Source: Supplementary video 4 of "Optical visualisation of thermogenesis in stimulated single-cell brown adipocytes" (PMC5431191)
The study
The authors test a temperature-sensitive fluorescent dye, ERthermAC, in cultured mouse and human brown adipocytes, and compare it with other readouts of cell activity, including mitochondrial membrane potential.

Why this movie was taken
It gives a close view of one representative mouse WT-1 brown adipocyte (differentiated from an immortalised preadipocyte line) loaded with the membrane-potential dye JC-1 and given isoproterenol, a beta-adrenergic agonist. Top panel: confocal fluorescence. JC-1 is red where it forms aggregates in polarised mitochondria and green as monomers, which are found in the cytosol when mitochondria are depolarised. Bottom panel: bright-field of the same field. By the methods, imaging is at one frame per minute, starting in medium equilibrated at 25 °C, with isoproterenol (10 µM final) added after about 5 min. The printed clock (h:min:s) runs from 00:00:00 to 01:59:00. Scale bars are drawn (white, top; yellow, bottom), but their length is not given in the text available.

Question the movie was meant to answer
Do the JC-1 signal and the bright-field appearance of the cell change after isoproterenol, and if so, when, and how do the two relate in time?

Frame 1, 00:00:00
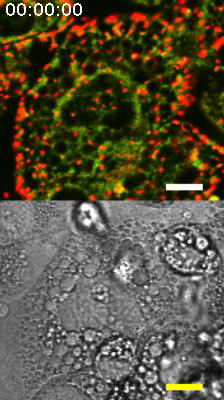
This brown adipocyte is unstimulated and holds both halves of its heat-making machinery in reserve: stored fat and charged mitochondria. Many lipid droplets of mixed size crowd around the large, smooth nucleus in bright-field, the multilocular pattern of a differentiated brown fat cell, and round voids in the JC-1 image probably mark droplets that exclude the dye. Between them lie numerous compact mitochondria with JC-1 aggregates, densest along the cell margins, so much of the population is polarised before the drug. Monomer signal fills the cytoplasm between droplets and rims the nucleus, where it may mark dye in perinuclear membranes or less polarised mitochondria; the baseline is therefore mixed. The few aggregate spots within the nuclear outline are probably mitochondria just above or below it.

In brown fat generally, beta-adrenergic receptors raise cAMP and activate protein kinase A, which drives lipolysis at the droplet surface. The freed fatty acids fuel respiration and activate UCP1, which lets protons re-enter the matrix without making ATP, releasing energy as heat. Isoproterenol, due at about 5 min, will test this chain: strong uncoupling should shift JC-1 from aggregates to monomers, while bright-field may show whether droplets and cell structure change alongside.

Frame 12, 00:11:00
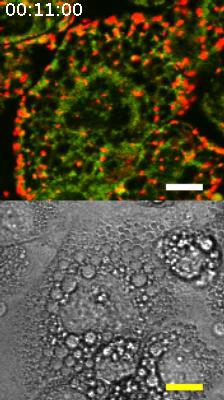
About six minutes after the nominal isoproterenol addition, the central brown adipocyte still holds membrane potential across much of its mitochondrial population, but the cell just below it is already collapsing. In that lower neighbour monomer signal rises from about 9 min, and by 11 min it fills the cytoplasm and starts to enter the nucleus. The central cell keeps its aggregates dense along the margins and scattered between droplets. Beta-adrenergic signalling may be under way in both, since receptor, cAMP and kinase steps generally take seconds to minutes, but JC-1 does not report them. Early fatty acid-driven uncoupling in the central cell could be partly offset by faster respiration, or be too mild to dissolve aggregates.

The central cell does show a first sign. Its monomer share creeps up from about 9–10 min, the rim around the nucleus broadens and softens by 11 min, and nearby droplets begin to gain contrast in bright-field. A small focus shift could add to this. The droplets remain plentiful, so no bulk fat loss is evident. The refractile bodies overlying the cells all vanish together between 3 and 4 min, which suggests that fluid moved, perhaps because the drug went in slightly before 5 min.

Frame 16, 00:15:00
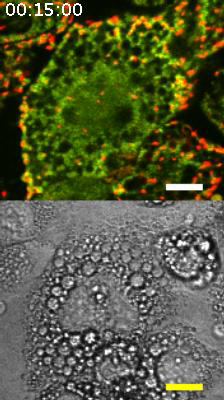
The brown adipocyte's mitochondria are now losing membrane potential, eight to ten minutes after the nominal isoproterenol addition, and the loss sweeps across the cell from left to right. Mitochondria along the left margin turn mixed by 12–13 min, while those on the right margin still hold aggregates and follow at 14–15 min; the monomer rise reaches its midpoint about a minute later on the right. Depolarisation waves that start at one side of the cell are known from brown adipocytes given noradrenaline plus palmitate (PMC3983686) and from isoproterenol-treated WT-1 cells (PMC5518710). One frame per minute is too coarse for a firm speed here. Monomer floods the nuclear region by 15 min, as expected if released dye diffuses away. The left and lower-right neighbours keep strong aggregates, which argues against bleaching or a simple focus shift; the upper-right neighbour begins to gain monomer at 14–15 min. Aggregates persist at the margins, so depolarisation is still partial.

The cell's shape follows with a delay. The left margin holds its place through 13 min and has moved in only about 1.5 µm by 15 min, and droplet contrast is still building, first below the nucleus and on the left. The cell is probably starting to contract and thicken. Fatty acid-activated UCP1 could explain the depolarisation, but mitochondrial injury could too; JC-1 cannot separate them. Droplets remain abundant.

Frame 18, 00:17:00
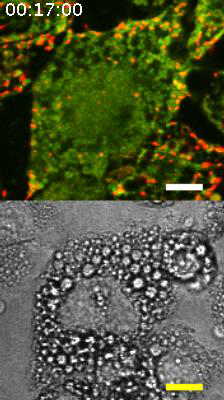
Depolarisation is spreading through the brown adipocyte as the cell pulls in its edges. Mitochondria along the left margin, still a nearly continuous row of aggregate and mixed signal at 15 min, are down to isolated spots by 17 min. Monomer peaks over the nuclear region and blurs the border between nucleus and cytoplasm, so little potential probably remains in the interior. Aggregates, many now mixed with monomer, hold out at the upper and right margins and the lower-left corner. The upper-right neighbour is following, its monomer signal more than doubling since 13 min, while the lower-right neighbour keeps its aggregates, so the loss is cell-specific.

The left margin moves in by about another 3 µm, the upper edge bows inward between attached points and the right edge starts to pull back, as expected for a cell under tension that still adheres. Contraction thus begins on the side that depolarised first. Beta-adrenergic signalling is reported to inhibit myosin phosphatase through protein kinase A in beige adipocytes (PMC9523048), which would favour actomyosin tension; weakened adhesion or injury could also contribute. Droplet refractility spreads in the same order and reaches the upper droplets by 17 min. Droplets remain abundant, so thickening explains this better than fat loss, and it may also blur their JC-1 voids.

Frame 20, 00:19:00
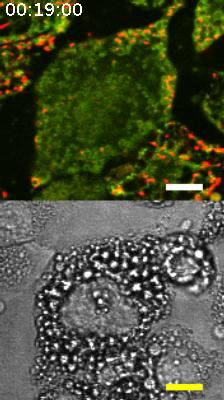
The brown adipocyte is now releasing some of its lateral contacts and rounding up while most of its mitochondria stay depolarised. The right side separates from its upper-right neighbour by 18 min, opening a gap that widens by 19 min, and the upper-left corner also pulls away. The left and right edges have each come in by about 6 µm since the start. The upper edge, bowed inward at 17 min, is nearly straight by 19 min as its left anchor yields, although a narrow process still reaches upward at the right. Tension is therefore probably exceeding adhesion locally; the cell has not detached. The upper-right neighbour has itself turned largely to monomer and its droplets become refractile at 19 min.

JC-1 aggregates are almost gone from the central cell's interior but persist along the upper-right and right margins, so a polarised minority survives. Monomer signal also dips through this cell, by about a fifth over the nucleus, while the lower-right neighbour holds its own. The dip comes during the fastest shape change, so thickening that shifts which cytoplasm lies in the confocal plane is the likelier cause; dye leaking across the plasma membrane is possible.

Droplets grow more refractile and crowd around a more sharply outlined nucleus, which fits contraction; they remain abundant, so bulk fat loss is still not evident.

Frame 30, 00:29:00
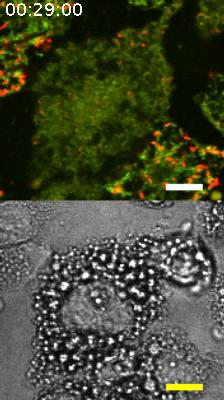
The brown adipocyte is losing most of its last polarised mitochondria, while its contraction has nearly stopped. JC-1 aggregates along the right margin thin out gradually and are almost gone by 29 min, leaving a few faint spots near the upper edge. Collapse is therefore nearly complete in this plane, with no sign of repolarisation. After about 21 min its edges move by less than 1 µm.

Monomer over the nucleus, which dipped at 18–19 min, recovers by 21–23 min and then holds nearly steady, so the dip was mostly not lost dye. From then the nuclear region outshines the surrounding cytoplasm, where monomer dims and turns patchy toward the periphery. Released dye has probably equilibrated into the nucleus, while crowded droplets exclude it from the cytoplasm; some dye loss may add to the peripheral dimming. The droplets stay abundant and refractile, some bulging individually at the left margin.

The upper-right neighbour, already mostly depolarised by 19 min, retracts further by 21 min and then dims, keeping only a few aggregate spots by 29 min. The left, upper-left and lower-right neighbours keep their aggregates, so cells differ in sensitivity or timing. Uncoupling and injury both remain possible.

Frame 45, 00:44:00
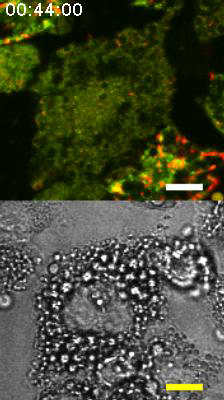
Another brown adipocyte, the left neighbour, now runs through the same collapse about 20 minutes after the central cell, following the lower and upper-right neighbours. Its mitochondria keep strong JC-1 aggregates through 34 min, then give way within a minute or two to bright, diffuse monomer, with a few marginal aggregates left at 39 min. Its droplets crowd and turn refractile at 35–37 min, about a minute behind the JC-1 shift, and by 42 min it is a compact, smooth-edged body. The abrupt switch, again with contraction close behind, suggests each cell crosses its own threshold, perhaps of fatty acid load or accumulated injury, including light damage. Its polarised state at 29 min was therefore delay, not resistance.

The central cell shows no repolarisation: only sparse aggregate spots remain, and its monomer signal dims slowly, including over the nucleus, consistent with dye loss or bleaching. Its shape barely changes and droplets remain abundant, so depolarisation is sustained without visible bulk fat loss. The lower-right neighbour stays polarised, although some of its mitochondria cluster into mixed-signal clumps.

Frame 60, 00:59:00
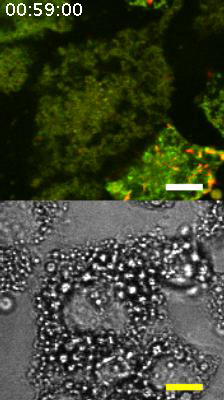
Two more adipocytes now lose mitochondrial potential, the upper-left neighbour first and the lower-right one last. The upper-left cell still carries marginal JC-1 aggregates at 49 min but is filled with diffuse monomer by 52–54 min. The lower-right cell's interior aggregates weaken from about 53–55 min, and monomer spreads through its interior by 57–59 min while many aggregates remain. Its elongated mitochondria at the far margin hold out longest, as the central cell's last marginal aggregates did. Droplet contrast rises in the upper-left cell over 51–58 min, behind its JC-1 shift, and the lower-right cell's margin and nucleus are only beginning to sharpen by 59 min, so shape change again trails collapse.

The persistent polarisation seen at 29 min was therefore delay. Onsets now range from about 10 to 55 min. In the same cell line, the rapid mitochondrial pH rise came 17 ± 10 min after isoproterenol (PMC5518710), so a variable lag belongs to this response, but the latest cells here are well beyond it. Cell-specific thresholds or cumulative injury, including phototoxicity, may both contribute.

The central cell stays depolarised, with abundant droplets and still-fading monomer, and shows no recovery.

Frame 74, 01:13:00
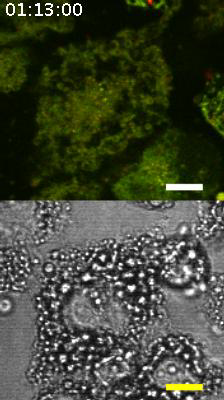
The lower-right adipocyte now completes its collapse, and its shape change follows within a few minutes. Its mitochondria are still resolved at 61 min, with aggregates along the far margin, but by 64 min most aggregates are gone and monomer is diffuse. Its extended right edge pulls in and its droplets turn refractile around a clear nucleus mainly from 61 to 64 min, and the cell is compact by about 66 min. The shift toward monomer was already half complete at about 58–59 min, so depolarisation ran some three minutes ahead of contraction, much as in the central cell.

Monomer then fades, first at this cell's periphery and more slowly near the nucleus, as the central cell's cytoplasm did earlier. Dye leakage, bleaching or thickening out of the confocal plane could all contribute.

The central cell stays depolarised, contracted and droplet-rich. The rounded, droplet-filled body that has overlain its upper-right edge since the start shows no JC-1 signal in this plane; it is perhaps a rounded cell lying above. A cell above the central one keeps a bright aggregate spot, so the field is not uniformly depolarised.

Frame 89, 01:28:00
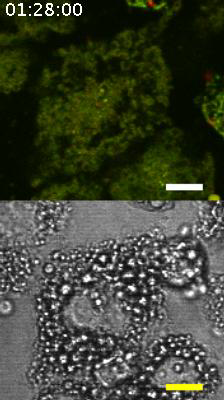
The central brown adipocyte stays in its end state through this interval: no JC-1 aggregates re-form across its cytoplasm, its outline barely moves, and its droplets remain abundant. More than an hour after collapse, the cell shows no sign of recharging its mitochondria. Its monomer signal fades only slightly, as slow dye loss or bleaching would produce.

The lower-right adipocyte is still settling. Its perinuclear monomer dims, while its periphery, nearly dark at 73–75 min, shows faint signal around droplet voids by 78–81 min and then dims again by about 86 min. Other cells change slightly over the same minutes, so a small shift of the confocal plane, or a change in this cell's height, explains the brief return better than new dye or recharging. Its crowded droplets become more separately resolved, without clear loss.

The dome beside the central cell persists without JC-1 signal, its contents slightly less refractile. The cell at the far right keeps a bright, network-like JC-1 pattern with few aggregate spots, and the cell above the central one keeps its spot, so some mitochondria probably remain polarised there.

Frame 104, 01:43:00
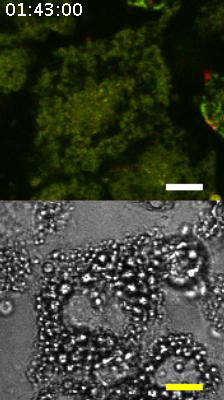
The depolarised adipocytes have settled into a stable state, with little change over these 15 minutes. The central cell's outline, nucleus and individual droplets stay in nearly the same places, and no aggregate population returns. A few small mixed-signal spots over its nuclear region dim by 1 h 43 min, just as a lone aggregate spot appears at its upper edge. Both panels shift slightly together at about 1 h 42–43 min, so a small change of focus probably explains these spots; neither is evidence of recharging or of further loss. The remaining monomer still outlines droplet voids, probably as dye bound to membranes that is lost only slowly.

About 100 minutes after the nominal isoproterenol addition, the droplets remain abundant. Lipolysis could still be releasing fatty acids without emptying them visibly. Persistent collapse with a fixed, contracted shape fits sustained uncoupling or lasting mitochondrial injury, and JC-1 still cannot distinguish these.

The far-right cell keeps its mitochondrial network, so dye and detection still report mitochondria that retain JC-1. The aggregate spot at its edge brightens from 1 h 41 min, again around the focus change, and is not clearly a gain of potential. Its signal looks patchier inside, but no collapse is evident.

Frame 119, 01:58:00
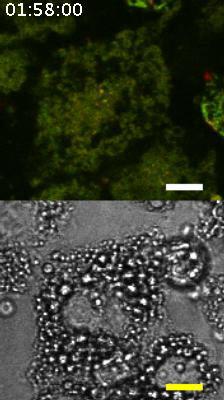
The central brown adipocyte ends the recording much as it settled by about 29 min: depolarised, contracted and still full of droplets. Its outline, nucleus and individual droplets hold their places, and its dim monomer signal barely changes. The lone aggregate spot at the upper edge fades by about 1 h 53–58 min, while small mixed-signal spots over the nuclear region become clearer again. Such spots vary with slight focus changes and are too few to mean recharging; they may be residual dye in a few mitochondria or other compartments.

The far-right cell keeps its JC-1 network and an aggregate spot at its edge. That spot peaks near 1 h 47 min and weakens again, as does the aggregate signal along the margin, probably through the same focal drift, though mild depolarisation is possible.

Over the whole movie, depolarisation in the central cell comes first, sweeping across it at about 12–13 min; droplet contrast and margin retraction follow some two to three minutes later, and none of these reverses. That order makes contraction an unlikely cause of the depolarisation, but whether UCP1-driven uncoupling or injury drives both remains open.

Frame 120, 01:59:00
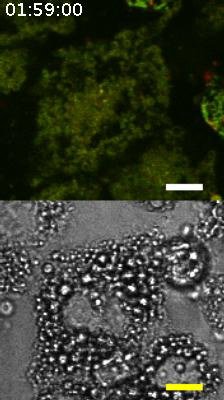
The central brown adipocyte does not visibly change in the last minute. Its mitochondria stay depolarised, with only faint monomer signal between the droplet voids, and the few spots over the nuclear region dim no more than their usual frame-to-frame flicker. The far-right cell keeps its JC-1 network, so at least one cell in the field still differs from the collapsed ones.

Individual droplets in the central cell hold almost exactly the same positions around the nucleus. Motor-driven transport and cytoskeletal activity often shift organelles within a minute in living cells, so this stillness could reflect tight packing after contraction, or perhaps low ATP once mitochondrial potential is lost; neither was measured here. The droplets' persistence argues against visible bulk fat depletion, but not against ongoing lipolysis. The end state therefore looks stable rather than a transient phase of thermogenesis, although the movie cannot show whether the cell could still recover.

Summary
Brown adipocytes store fat in many droplets and keep their mitochondria charged. In brown fat generally, beta-adrenergic signalling drives lipolysis, and the freed fatty acids fuel respiration and activate UCP1, which dissipates the proton gradient as heat. At the start, the central cell is spread, droplet-rich and dense with JC-1 aggregates, and it largely stays so through 11 min, when the cell just below is already collapsing. At 12–13 min mitochondrial depolarisation sweeps across the central cell from left to right, and monomer floods the cytoplasm and nuclear region by 15–17 min. From 14–15 min the left margin retracts, and the upper and right edges follow from 17 min; left and right edges each move in about 6 µm by 19–20 min as droplets turn refractile and gaps open to neighbours. The last marginal aggregates are mostly gone by 29 min, and monomer then fades slowly. Neighbours collapse one by one: lower at 10–11 min, upper-right at 14–18, left at 35–36, upper-left at 52–54, and lower-right from about 55 to 64. The central cell stays depolarised and contracted to 1:59, with droplets still abundant. The far-right cell keeps a bright JC-1 network with few aggregate spots.

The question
Both readouts change after the nominal isoproterenol addition at about 5 min, and JC-1 changes first. In the central cell the shift to monomer passes its midpoint at about 12–13 min, while droplet contrast does so at about 15 min and the margins move from 14–15 min. The earliest traces of both, at 9–11 min, are too faint to order firmly. The frames at 13, 17 and 29 min show the sequence. JC-1 also leads in the five neighbours that collapse, by roughly one to four minutes. Neither change reverses. The movie answers whether, when and in what order, but not why. It has no undrugged, equally illuminated control of its own. In the same cell line, vehicle produced no mitochondrial pH response over 60 min and undifferentiated cells did not respond to isoproterenol (PMC5518710), which supports the drug as trigger; it does not separate UCP1 uncoupling from injury here.

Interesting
First, neighbouring cells collapse over some 50 minutes, each as a switch within a few minutes. Each may cross its own threshold of fatty acid load, calcium or light damage. Isolated brown adipocytes also differ in their potential response to noradrenaline, and receptor number or lipase phosphorylation does not readily explain it (PMC5680398). The staggering is clear, its cause unknown. Compare no-drug, low-light, propranolol and UCP1-knockout cells, adding a calcium reporter.

Second, depolarisation crosses the central cell as a front, and contraction starts on the same side. Fronts of depolarisation and mitochondrial fission are known in stimulated brown adipocytes, at about 12 µm/min with noradrenaline plus palmitate (PMC3983686). Here the crossing takes about one to two minutes, so the direction is fairly sure and the speed is not. Some marginal aggregates outlast the interior, perhaps because they were denser or more polarised. Test with imaging every few seconds, z-stacks and TMRM at non-quenching concentration.

Third, collapse persists for over 90 minutes in a contracted cell whose droplets hardly move, with no visible bulk fat loss. This could be lasting injury or ATP shortage rather than regulated thermogenesis; I am sure of the persistence, not the meaning. Test with drug washout, propidium iodide, an ATP sensor, glycerol release and a myosin inhibitor.

